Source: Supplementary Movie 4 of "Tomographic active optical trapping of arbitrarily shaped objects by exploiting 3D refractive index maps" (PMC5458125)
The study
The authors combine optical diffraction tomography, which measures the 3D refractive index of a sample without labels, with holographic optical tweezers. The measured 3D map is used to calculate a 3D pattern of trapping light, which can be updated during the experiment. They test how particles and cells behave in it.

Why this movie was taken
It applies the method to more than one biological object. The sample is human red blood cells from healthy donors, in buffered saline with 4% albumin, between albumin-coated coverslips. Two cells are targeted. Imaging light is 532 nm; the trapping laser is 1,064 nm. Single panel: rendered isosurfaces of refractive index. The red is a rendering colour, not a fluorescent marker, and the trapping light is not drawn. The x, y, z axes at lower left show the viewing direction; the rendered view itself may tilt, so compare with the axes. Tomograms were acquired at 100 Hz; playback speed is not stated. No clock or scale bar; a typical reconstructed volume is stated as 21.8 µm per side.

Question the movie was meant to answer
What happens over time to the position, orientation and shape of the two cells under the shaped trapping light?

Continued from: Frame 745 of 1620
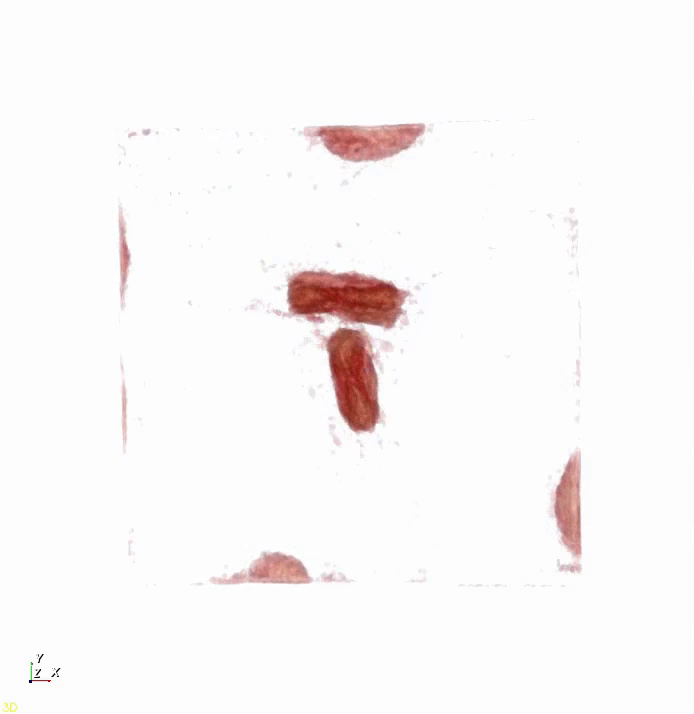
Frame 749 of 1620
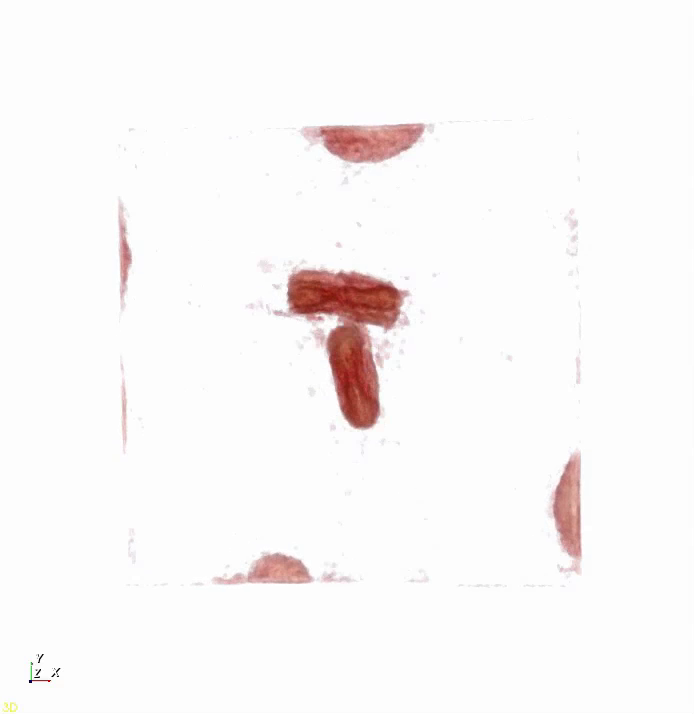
The lower-y red cell makes the last small part of its approach, and its leading rim now meets, or very nearly meets, the middle of its neighbour's broad face. Seen along z, the cell creeps only about 0.1–0.2 µm farther along y, if the volume has its typical size, and faint material now bridges the narrow slit. Such a short step after the earlier 2 µm advance suggests the cell is settling into a repositioned trap or slowing as fluid is squeezed from the gap.

The higher-y cell neither recoils nor dents, and the lower-y cell keeps its slant and smooth edge-on profile, so any contact force is too small to bend these compliant membranes visibly. The bridge could also be two blurred index boundaries merging at the rendering threshold. Adhesion therefore remains unproven; an edge-to-face meeting also offers little membrane area for it, unlike the face-to-face stacking of red cells in rouleaux.

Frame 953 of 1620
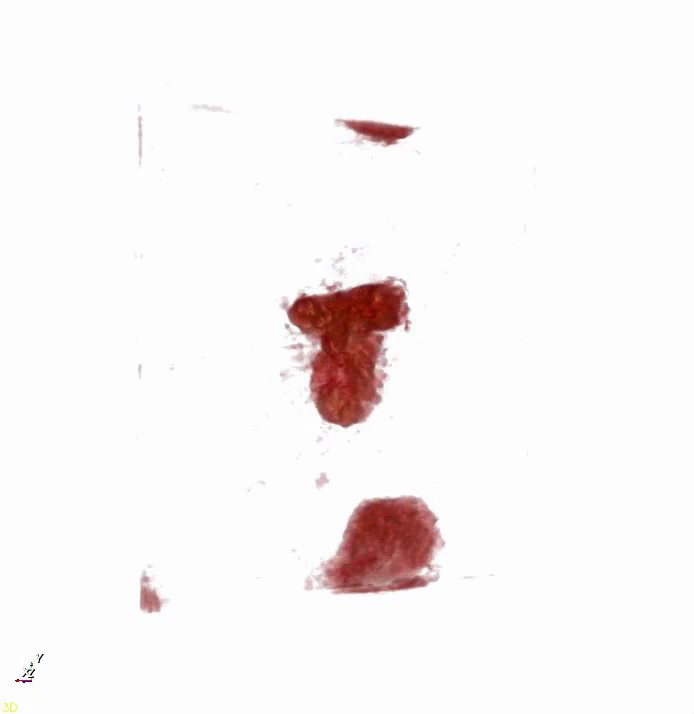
The two red cells now form one continuous T, probably because the trap has closed the last gap and presses rim against face. The slit is lost in one jump, at the moment the untargeted cells are replaced, so the closing itself probably falls in a gap in the recording. The pair then shifts together by nearly 0.5 µm toward lower y, if the volume has its typical size, while the untargeted cells stay put, and the higher-y cell comes slightly further onto its neighbour. The lower-y cell loses most of its slant, and its leading rim changes from rounded to broad at the join. The join persists as the view turns about y, so the cells really do meet in depth. Soft membranes flattening together would explain the broad join, but index boundaries merging at the threshold remain possible, and neither adhesion nor membrane fusion is shown.

The turn again reveals the lower-y cell's broad face, so it remains an upright disc. An untargeted cell at the lower-y edge provides a useful comparison: broad along z and a tilted slab from the side, it lies much flatter. This strengthens the case that optical torque keeps the targets on edge. Untargeted cells changed position again before the turn while the pair nearly stayed, consistent with continued holding.

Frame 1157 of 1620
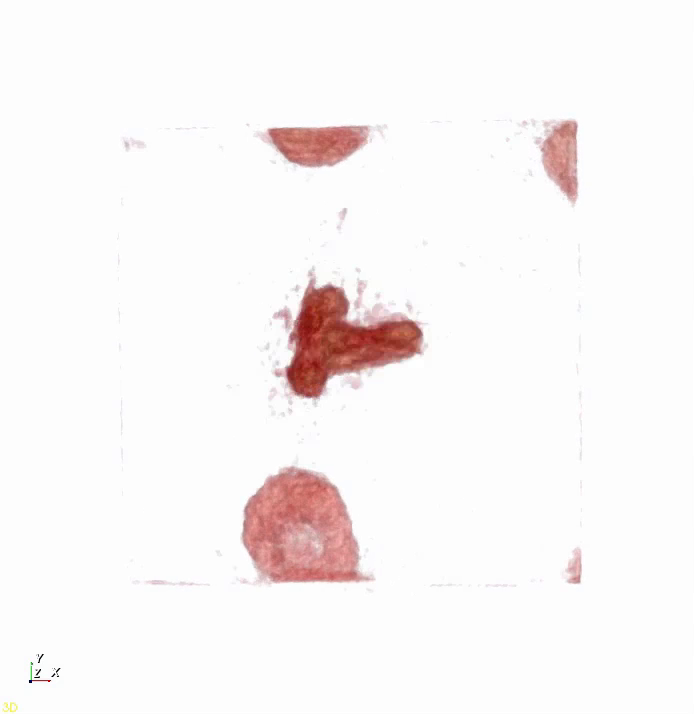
The trap now turns the joined red cells as one T, through about 85° about z, anticlockwise with x to the right and y up. Once the view is back along z, the stem cell swings from pointing toward lower y to pointing toward higher x, and its neighbour turns with it. The axes and volume borders stay fixed, so viewpoint is not the cause.

The turn comes in three steps of roughly 30°, with clear pauses near 30° and 60°, the third almost complete here, and the pair's centre barely travels. The untargeted cells keep their places during each step but are rearranged during both pauses, while the pair holds its angle to within about a degree. Flow would not do this; a light pattern rotated in stages about the pair would. A single focused beam is calculated to exert no aligning torque on a red cell about the beam axis (PMC9867239), so turning on command about z, if z is the beam axis, needs light with structure across the beam. The cells stay nearly perpendicular and on edge, without lasting stretch, so drag bends them little. Moving together does not prove adhesion, because the pattern could turn each cell separately.

The untargeted cell at lower y lies flat with a pale central dimple, supporting healthy discocyte form and optical holding of the upright pair.

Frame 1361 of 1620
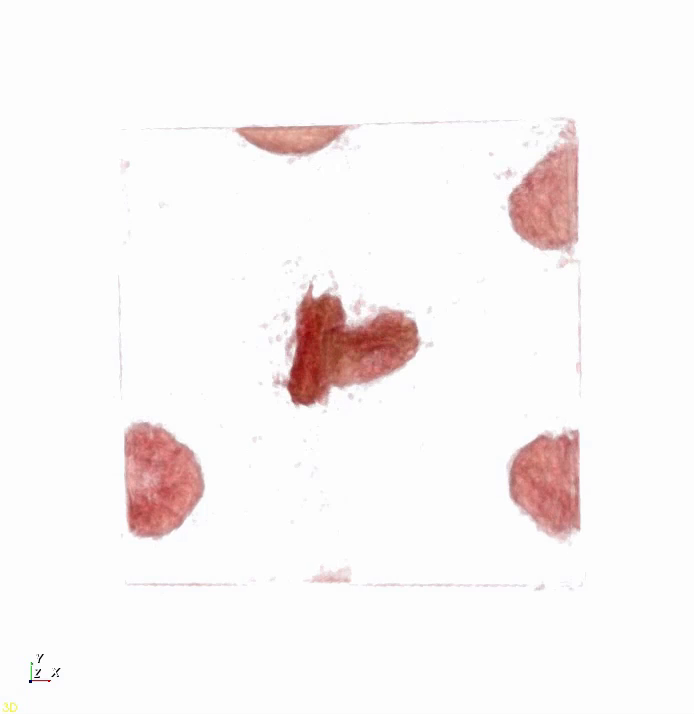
The joined red cells first finish their turn: the whole T swings the last few degrees and the stem's free end lifts toward higher y. The stem cell then begins to roll about its long axis, while the crossbar cell stays on edge. Seen along z both before and after, the stem keeps its length but becomes about a third broader and paler along one flank, as expected when a disc turns its face partly toward z and light crosses less haemoglobin. A little of this broadening accompanies the end of the turn, but most comes late, in one short step, while the untargeted cells stay put. A twisted light pattern probably drives the roll; weakened holding that lets this cell relax toward flat is an alternative. Some unbending could also contribute.

Between these changes, the view turning about y shows the crossbar as a nearly round upright face and the untargeted dimpled cell as a tilted slab, confirming their different attitudes; this turn begins and ends on the same picture along z, so it shows one frozen tomogram. The untargeted cells are then abruptly rearranged while the pair stays put, so holding probably persists across a recording jump. The contact survives the roll, though adhesion remains unproven.

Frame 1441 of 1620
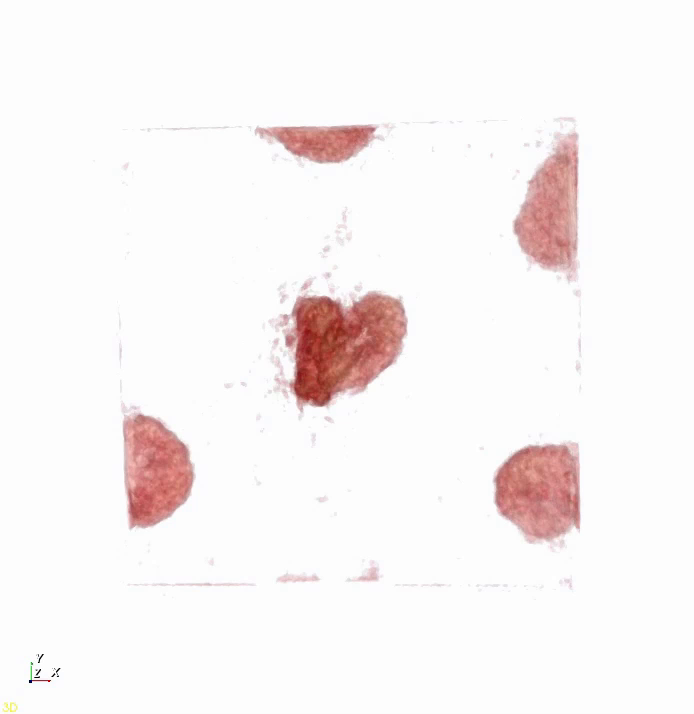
The joined red cells change from a T to a lopsided V as the stem cell swings toward higher y, closing the angle with its neighbour. Seen along z throughout, the stem's free end first lifts slightly, then moves most of the way in one quick step and nearly stops. The crossbar cell turns only about 10° in the same anticlockwise sense, bringing its long axis close to y, and broadens a little. The pair therefore does not turn as one rigid unit; the contact probably lets the cells pivot or slide.

The stem also looks rounder and paler, consistent with more roll of its face toward z. Relaxation toward flat could add to this, but the stepwise swing and the steady position afterwards fit a changed light pattern better. Bending near the contact could contribute, and overlap in depth could exaggerate the shared area. The untargeted cells jump before the main step and stay put during it, so flow is unlikely.

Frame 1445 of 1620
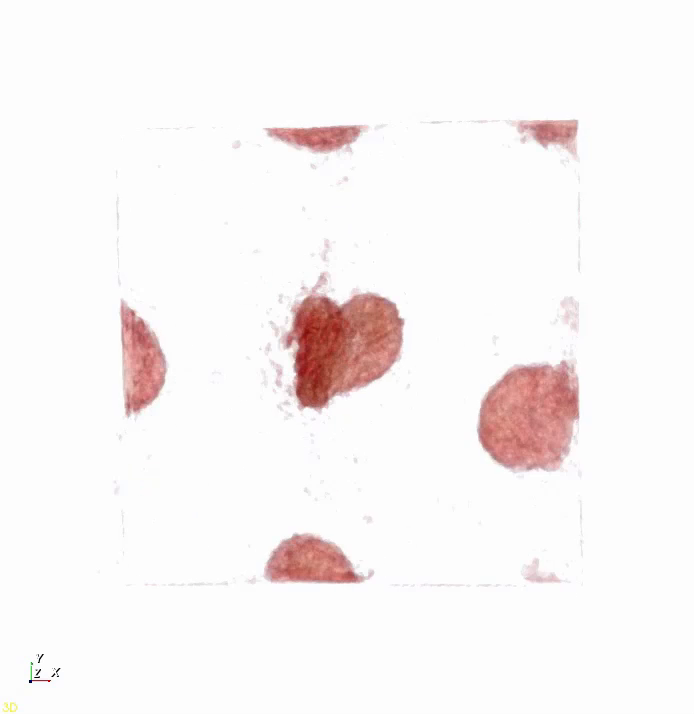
The two red cells stay held in place as a touching pair and make the cleft of their V shallower. Still viewed along z, the notch between their free ends fills by only about 0.3–0.4 µm, if the volume has its typical size, and a shallow notch remains, while the pair's outer outline hardly shifts. The former crossbar cell becomes a cleaner, denser upright band, whereas the former stem cell looks fuller and more evenly pale, as a disc turned further toward z would. More roll of this second cell, with some overlap in depth, probably explains the filling; soft membranes flattening along a longer contact could contribute, but adhesion is still unproven.

The untargeted cells are rearranged at the same moment, several toward higher y if they are the same cells, so this is probably another recording jump. The pair's unchanged place among displaced neighbours again supports trapping, but the apparent speed of the change means little.

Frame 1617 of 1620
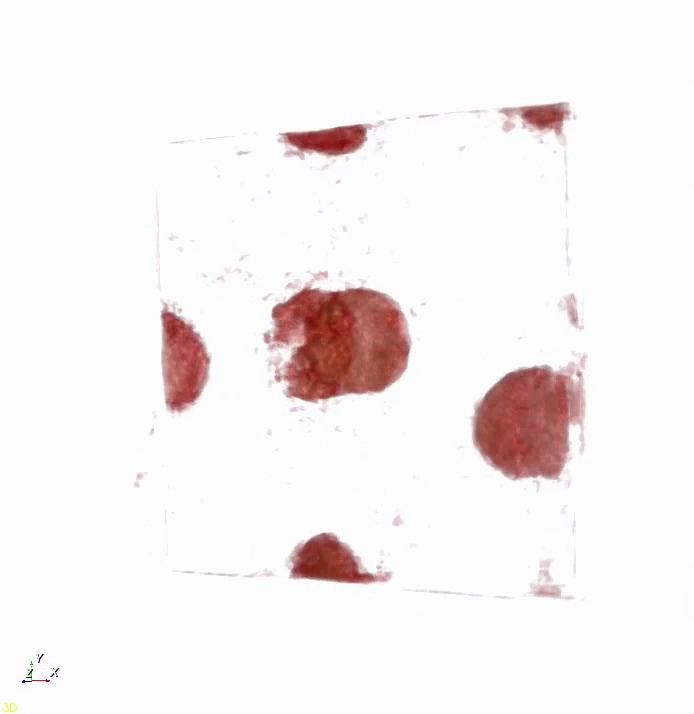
The trap completes the compaction of the two red cells into a close pair: the former stem cell fills the cleft and turns a broad face toward z, while its neighbour stays on edge. Seen along z, the V gradually becomes a D about 5 µm across, if the volume has its typical size, and the untargeted cells stay put, so flow is unlikely. Partway through, a small round opening appears in the middle of the stem cell's pale face and soon fills again. It is probably the dimple of a discocyte coming face-on, where the haemoglobin layer is thin enough to drop below threshold, and it supports roll over flattening. A changed light pattern probably drives this roll.

The view then turns about y without clear further cell motion. The neighbour shows a broad upright face, with a lengthwise rib across the pair in oblique view. This fits two discs still roughly perpendicular, rim against face, rather than stacked as in rouleaux, and suggests that the earlier V was more roll than folding together. The stem cell's short visible width could mean depth overlap, residual tilt or bending. The upright cell's ragged notch is probably thin or poorly reconstructed cytoplasm, not rupture. Adhesion remains untested because the cells are never released.

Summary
Each red cell is a soft bag of haemoglobin whose high refractive index lets shaped light pull and turn it. Two separate, tilted cells at frame 1 stand on edge one after the other: the lower-y cell by frame 273, its neighbour by frame 429. On the way the higher-y cell also turns temporarily (about frames 196–259). Side views (frames 513–633) show upright discs nearly perpendicular to each other. From frame 633 to 745 the cells step 1.5–2 µm at a time (assuming the typical volume), largely independently, and by frames 749–953 they meet rim to face as a T. The T turns in three steps of about 30°, reaching about 85° by frame 1157 and 90° soon after. The stem cell then rolls (by frame 1361) and swings into a V (by frame 1441), and the pair compacts into a D-shaped outline by frame 1617. Untargeted cells keep their places during these steps, so a changing light pattern probably drives them. The discs turn, with at most gentle bending. Playback speed is unknown and the recording seems to jump repeatedly, so frame numbers give order, not rates. Distances are also uncertain: on the typical scale the upright discs span only about 5.5 µm, below the usual 7.5 µm average (PMC4792142), so the true lengths may be larger, or the threshold may trim the rims.

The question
The two cells stand up, are brought together, turn as a T and end as a compact pair. Position and orientation are answered clearly: frames 273 and 429 show standing, 693–953 approach and contact, 1157 rotation, and 1361–1617 roll and compaction. Shape is answered only partly. Outlines along z change greatly, but side views attribute most of this to disc rotation. Gentle bending of the higher-y cell and flattening at the contact remain possible, and no lasting stretch is evident. The cause is inferred, since the light is not drawn and no release or light-off control is shown. The four completed viewpoint turns begin and end on the same picture, so each shows one frozen tomogram and says nothing about holding; the evidence for holding is that the pair keeps its place and angle across jumps that rearrange the untargeted cells.

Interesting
First, the T turns almost rigidly up to frame 1157, yet the joined cells pivot between frames 1361 and 1441: the stem swings much farther than its neighbour. This could mean a weak, slippery contact in albumin, although the light may steer each cell separately. I am moderately sure of the pivoting, but not of weak adhesion. Pulling one cell away, with and without albumin or a rouleaux-promoting polymer such as dextran, would test it.

Second, the higher-y cell looks hollowed on one side and arched on the other along z around frames 633–693, while its neighbour stays straighter. Bending under light or a difference in membrane stiffness could explain this; confidence is low because the dimple and poor axial resolution could mimic it, and the arch seen from the far side near frame 577 may be only perspective on a slightly tilted disc. Swapping the two light patterns and measuring recovery after release would help.

Third, an untargeted dimpled cell lies much flatter than the upright pair (frames 953–1361). Flat may be the unforced resting attitude: the single red cell in another movie of this study also starts broad and dimpled along z before it is turned. I am fairly sure of the contrast, less of its cause. Switching off one trap should show whether that cell falls flat, and how quickly.

